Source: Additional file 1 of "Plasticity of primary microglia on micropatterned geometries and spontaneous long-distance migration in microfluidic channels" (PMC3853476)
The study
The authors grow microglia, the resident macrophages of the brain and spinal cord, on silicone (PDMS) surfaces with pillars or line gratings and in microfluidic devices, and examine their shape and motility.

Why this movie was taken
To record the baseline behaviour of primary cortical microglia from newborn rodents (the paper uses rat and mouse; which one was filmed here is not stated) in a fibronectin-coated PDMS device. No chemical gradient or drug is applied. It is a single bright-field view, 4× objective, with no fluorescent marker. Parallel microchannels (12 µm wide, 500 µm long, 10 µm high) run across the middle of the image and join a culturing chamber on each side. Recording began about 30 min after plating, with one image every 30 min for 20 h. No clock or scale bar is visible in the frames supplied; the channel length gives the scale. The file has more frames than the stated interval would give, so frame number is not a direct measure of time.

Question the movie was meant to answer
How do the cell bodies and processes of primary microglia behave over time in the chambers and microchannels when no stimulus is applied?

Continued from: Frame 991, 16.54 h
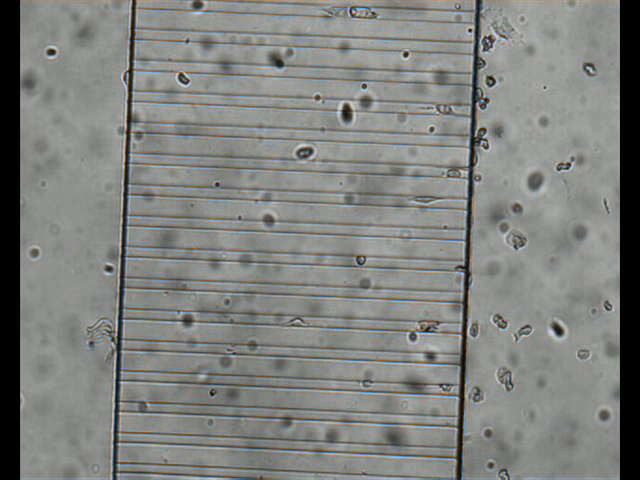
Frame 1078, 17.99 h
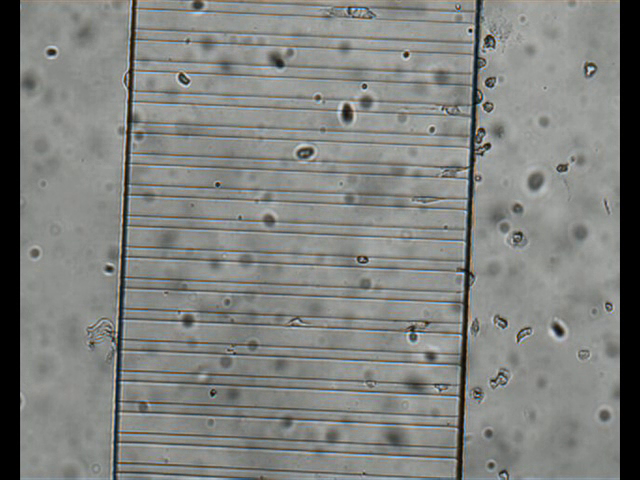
A microglia from the wall has now entered a channel that already holds another. The elongated cell that had kept a process hooked into the mid-row channel is gone from the wall, and a dark, stretched body lies along one sidewall just inside, opposite the compact resident, which barely moves. Adhesion of the long-held process has probably let myosin draw the body in, hours after the probe was first made.

Elsewhere microglia mostly redistribute their shape around nearly fixed positions. In the lower two-cell channel, the follower and the third cell overlapping it move about 15-25 µm deeper, the third cell ahead, while the leader stays put. The upper leader's former follower flattens and edges about 10 µm toward its own mouth. In the lowest occupied channel, the separated pair no longer widens. The cell hooked around its mouth lower down shortens its remaining piece inside as its body bulges farther outside.

On the open floor, the clustered cell gathers a compact centre within a thin surrounding skirt, probably spreading in all directions rather than polarising. A two-lobed cell remains joined, which still cannot distinguish division from contact. The ragged veil near the wall fades into a granular patch, so my confidence in healthy spreading is weakened: extreme thinning or degeneration both fit.

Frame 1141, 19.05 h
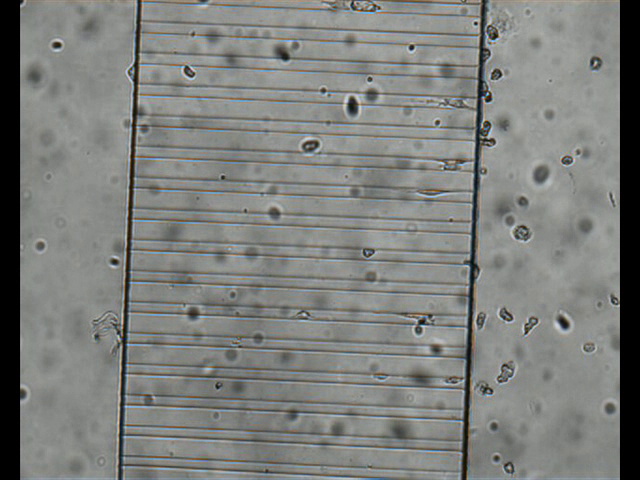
Microglia are still cycling between protrusion and contraction with little net travel: most channel bodies shift by 10 µm or less. The exception is the outer cell of the separated pair, which first edges inward, then moves about 20 µm toward its mouth. The upper leader's follower stretches to roughly 100 µm, sending a fine process inward while its other end spreads toward its mouth. It then draws in part of that process, so opposing fronts probably cancel. In the mid-row channel, the newcomer lies along one sidewall and the resident along the other, and together they bridge the channel without either being pushed out. In the channel below, a cell thickens into a refractile spindle, as expected if myosin contraction gathers a flattened cell. In the lower two-cell channel, the follower again extends inward, its body in place.

The cell hooked around a mouth briefly lengthens its inner piece to about 25 µm, then shortens it. That piece is therefore probably still protrusive, not simply a tail being released.

On the open floor, the clustered cell pulls its skirt into a rounder, textured body. The two-lobed cell stays joined and broadens, giving no evidence of completed division. The granular patch near the wall has not regathered, which favours degeneration slightly over reversible thinning.

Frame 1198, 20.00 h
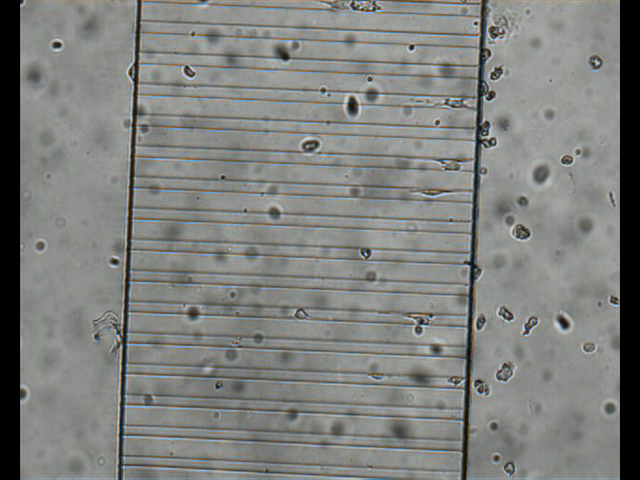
Twenty hours after recording began, microglia still remodel without a stimulus, but shape changes continue with little travel. In the lower two-cell channel, the leader rounds from a flat sliver into a teardrop within one step, its thin tail pointing toward the follower. Myosin contraction has probably gathered its spread body. The follower's inward process reaches about 20 µm deeper while its body stays put, so protrusion is again uncoupled from traction.

The separated pair in the lowest occupied channel moves about 10 µm farther apart, so their separation had only paused. The upper leader's former follower thickens and edges toward its mouth, but keeps its long inward process. No new crossing occurs.

On the open floor, the clustered cell becomes lobed and lopsided, and the two-lobed cell draws into a broader mass without separating, so division remains unsupported. The granular patch does not regather, still favouring degeneration; a neighbouring cell grows ragged beside it, but scavenging cannot be established.

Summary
Microglia move by repeatedly coupling and uncoupling processes from the cell body. Actin probably extends the processes, integrins grip the fibronectin, and myosin draws the body up or pulls the process back; in other work, microglia with myosin II blocked fail to elongate [PMC8267657]. Mostly rounded and lying along the loading wall at 0 h, at least six had entered channels by 1 h, one with its front 165 µm deep. From 2 to 4.5 h some stretched to 120 µm or more, probed and reversed, while a compact spindle crept in at about 20 µm per hour until 7.5 h, then rounded up and stopped. One upper cell travelled almost a full channel by 7.5 h, turned back, recovered, emerged at 13.5 h and settled outside by 15 h. Another probably left one channel near 13 h and entered the next by 18 h. From about 12 h, remodelling in place became more common, and it dominated by 18-20 h. On the open floor many cells stayed compact, while one cycled between thin sheets and lobed bodies, moving about 75 µm toward the wall from 4.5 to 10 h. A larger cell of uncertain identity spread into a veil that faded to a granular patch by 18 h, possibly degenerating. The movie is 40 images, each held for 30 frames, so each was taken up to 0.5 h before its label.

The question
The movie answers it partly. It clearly shows that unstimulated microglia keep extending and retracting processes, in both chambers and channels, throughout recording. Bodies follow only sometimes: channel cells become bipolar spindles that advance, pause and reverse (4.51 and 9.52 h), and one crosses (4.51-14.99 h). Open-floor cells are lobed, rounded or sheet-like (4.51, 14.99 and 20.00 h). One field, few cells, no markers and half-hour sampling prevent firm rates or a fair comparison of chamber with channel. Cells entered from one side because they were loaded there, and the opposite chamber stayed nearly empty. Identity and viability of individual cells are unconfirmed.

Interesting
1. Persistence differs greatly between cells in identical channels. One moved about 165 µm over two successive images, an hour of recording, by the 6.52 h note, while its follower stayed in place and the compact spindle crept about 20 µm. This could mean distinct polarity states or chance; I am confident of the difference, not its cause. Track many cells with an actin reporter, with and without myosin inhibition.

2. Contact has different outcomes. One pair joined at 10.53 h, separated by 12.53 h and was about 110 µm apart at 14.99 h, but pairs in the topmost and lower two-cell channels stayed overlapped from about 9.5 h to the end. Delayed contact repulsion, adhesion or simple lack of space are possible; three pairs cannot decide. Mix two differently labelled populations and compare movement after contact with solitary controls.

3. At least four channel cells later shifted back toward the loading side, while others, including the leader in the lower two-cell channel and the topmost pair, ended deeper; compare 6.52 with 20.00 h. Signals from the crowded wall, self-made nutrient gradients or random return could explain the returns. I am confident of individual shifts, not of any bias. Load cells on both sides or on neither after entry, and test whether the bias changes.

